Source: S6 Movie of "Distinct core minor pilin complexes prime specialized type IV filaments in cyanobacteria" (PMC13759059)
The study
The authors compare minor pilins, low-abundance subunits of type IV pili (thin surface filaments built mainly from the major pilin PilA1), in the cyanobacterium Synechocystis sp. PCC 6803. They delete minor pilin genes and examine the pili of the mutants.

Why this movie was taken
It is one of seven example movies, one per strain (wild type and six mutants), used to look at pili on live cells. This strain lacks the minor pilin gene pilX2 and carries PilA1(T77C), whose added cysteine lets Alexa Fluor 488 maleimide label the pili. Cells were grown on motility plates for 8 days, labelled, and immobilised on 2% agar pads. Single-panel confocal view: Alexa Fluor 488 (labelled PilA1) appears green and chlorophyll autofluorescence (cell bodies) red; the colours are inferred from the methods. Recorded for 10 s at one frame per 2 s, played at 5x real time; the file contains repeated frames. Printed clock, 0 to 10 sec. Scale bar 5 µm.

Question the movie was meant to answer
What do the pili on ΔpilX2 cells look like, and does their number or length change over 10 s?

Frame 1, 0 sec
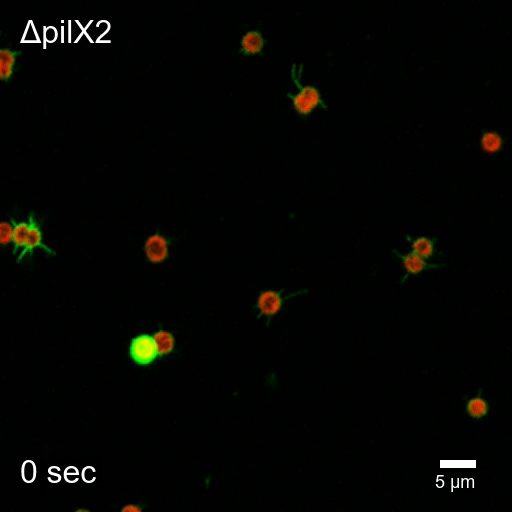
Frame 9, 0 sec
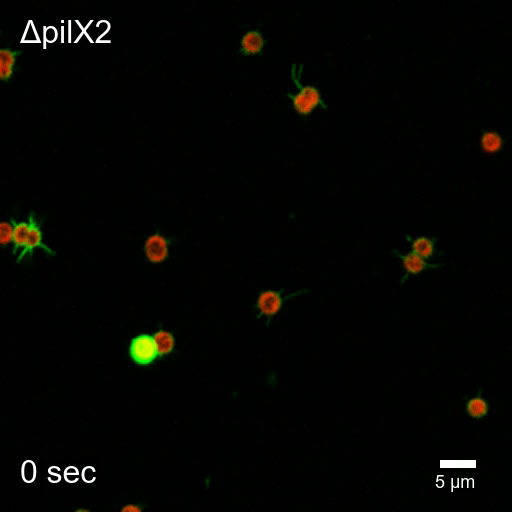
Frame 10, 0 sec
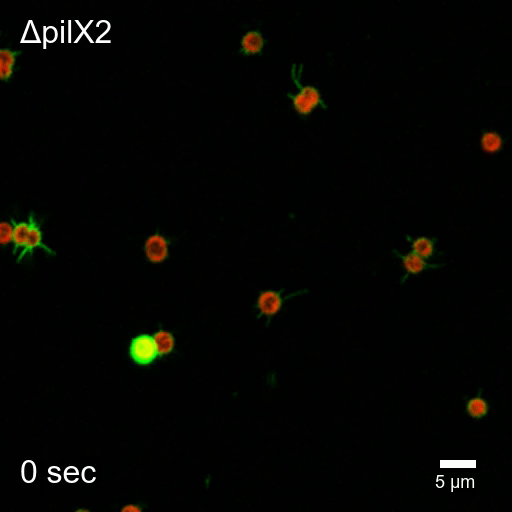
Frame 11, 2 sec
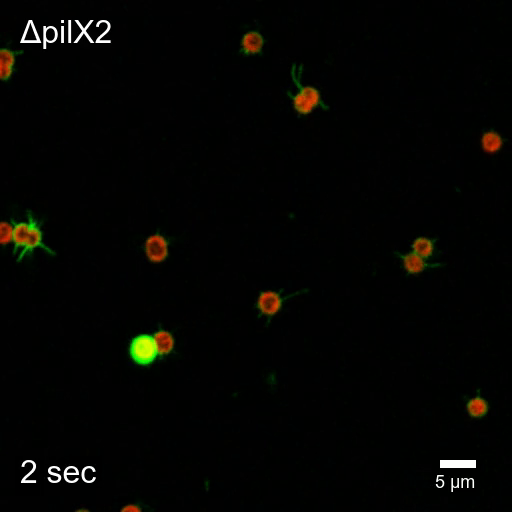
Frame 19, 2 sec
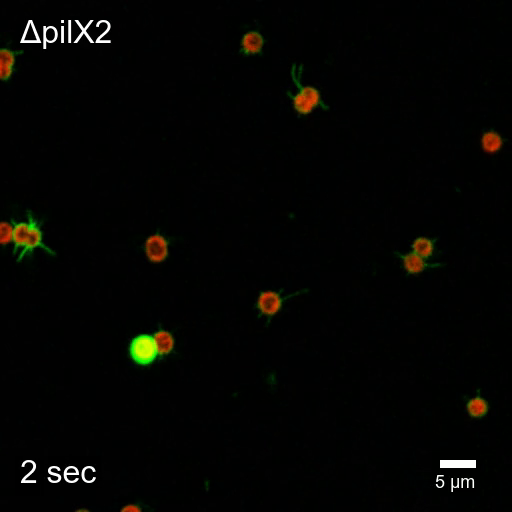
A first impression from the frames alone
Two long pili sharing one basal line disappear one after the other. Seen: two roughly 4 µm labelled filaments leave the pair along one line and then separate, like a Y. Both are present at 0, 2 and 4 s. One arm is short at 6 s and gone as a separate line at 8 s, while the other stays long. The other is then reduced to a stub of about 1.3 µm by 10 s, so the second large loss follows the first instead of coinciding with it. Known: each type IV pilus is normally built by its own envelope machine and can be disassembled by a PilT1-type motor. Inference: the order could be chance, or the two pili may be bundled at the base, fed by neighbouring machines, or served by retraction ATPase that passes from one machine to the next. A shared stem is unlikely to be a branched pilus, but one section cannot separate a bundle from overlap.

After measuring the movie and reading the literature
Two neighbouring bacterial pili retract seconds apart
On one pair of cyanobacterial cells, two long surface filaments that lie together near the cell shorten in turn within about 6 seconds, which looks like ordinary retraction of separate pili and gives no evidence of a hand-off.

The claim that one pilus hands over to the next cannot be tested here: there is one pair (n = 1), a frame every 2 s, one focal plane, and no motor mutant or labelled motor.

Type IV pili are filaments that a cell builds and withdraws in seconds. The first reader saw two long pili on a pair of ΔpilX2 cells rise from one line, like a Y, and vanish in turn. The sight is real. The movie has six true time points, the cells do not drift and both filaments are sharp through 4 s. The right arm measures 3.06 µm at 4 s, 1.60 µm at 6 s and is gone at 8 s. The left arm, traced from inside the rim, is 5.28 µm at 6 s, 4.65 µm at 8 s and a stub at 10 s. The left arm therefore starts to shorten in the interval in which the right one finishes, and a third short pilus goes together with the left arm.

Retraction is inferred. For it: a partial length was caught for each arm, the shaft keeps its path and no loose filament is found nearby. An isolated ΔpilX3 pilus shrinks similarly. Against it: withdrawn label does not visibly return to the ΔpilX3 cell, and the focal cell's late gain follows an unexplained fall. Both arms also lengthen together at 4 s, as tilting might make them do. Tilt and breakage stay open.

The stem is probably two pili lying together or crossing. Its green falls when the right arm goes, clearly at row 80 but not near the cell. The paper's electron micrographs show filaments running together and parting in other strains.

The order is uninformative: two random losses in five intervals fall in different intervals 80% of the time and in adjacent ones 32% of the time. In the one wild-type neighbouring pair measured, one pilus shortens and the other stays. Among 14 chosen cells or groups in five other movies I saw no second common-stem succession, too few for a delay test.

The source paper counts such events, attributes dynamics mainly to retraction and offers these movies as examples; I found nothing on the timing of neighbours. Its main Fig 3 image was not viewable. Maleimide-labelled pili of a related cyanobacterium retract at 2.3 ± 0.6 µm/s; our slower values are 2 s averages. Verdict: confirmed sight, ordinary explanation, low interest.

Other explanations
1. Coupled retraction (bundle mechanics, or a PilT motor passed between neighbouring machines): about 5%. For: adjacent timing, shared stem. Against: adjacency is 32% by chance; overlap at 6-8 s; third pilus lost together with the left arm; the 1 WT neighbouring pair measured did not follow within 10 s. The motor was not imaged.

2. Tilting out of focus: about 12%, mainly for the left arm's last step. For: one section; sway and blur occur in other cells; the joint tip shift at 4 s. Against: no drift, red sharpness falls only from 2.93 to 2.87, the stub keeps its line.

3. Breakage: about 6%. For: free labelled fragments exist in the WT movie. Against: a partial length was caught for each arm; no detached filament within about 10 µm at 8 or 10 s. A fragment leaving the plane would be missed.

4. Branched pilus: about 2%. Against: established pilus structure and the modest stem dimming.

Bleaching, drift and splicing do not explain it. Bundle versus optical overlap at the stem cannot be told apart.

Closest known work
Nearest opened: PMC13759059 (source): same strain and movie; pilus retraction over 10 s counted per cell. Left as new: only the timing of two neighbours in 1 pair.

PMC9090330 (opened in passages): Thermosynechococcus, maleimide-labelled PilA1; extension 1.6 ± 0.4, retraction 2.3 ± 0.6 µm/s. Same method and process. Here the right arm gives 0.73 µm/s at 4-6 s and the left about 1.25 µm/s at 8-10 s: both slower, but averaged over 2 s and so lower bounds. Different species; paired order not addressed in passages read.

PMC12288463 (opened in passages): cyanobacterial pilus review; PilB extends, PilT retracts, pilT1 loss gives hyperpiliation. It cites Biais et al. 2008 on cooperative retraction of bundled pili (PMC2292754), which could not be opened; known to me by title only.

PMC11868832 (opened in passages): P. aeruginosa pilus dynamics; no succession of neighbours in passages read.

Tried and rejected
Return of label to the cell: focal cell-plus-rim green rises 34043 to 36807 from 6 to 10 s, while 8 of 9 other cell groups decline and 1 is flat. But the focal value fell by about 2000 before that, during the right arm's main loss, and the clear ΔpilX3 retraction gives no rise (26074 to 25095). Not used as support.

Automated loss detector, six movies: finds the focal losses, but swaying and blurred pili give 415 losses and 368 gains in WT alone; no delay statistic was made.

Joint tip shift of both arms at 4 s: extension or tilt, unresolved; other cells in the movie do not brighten together.

Stem dimming: clear at row 80, not at row 84; modest support only.

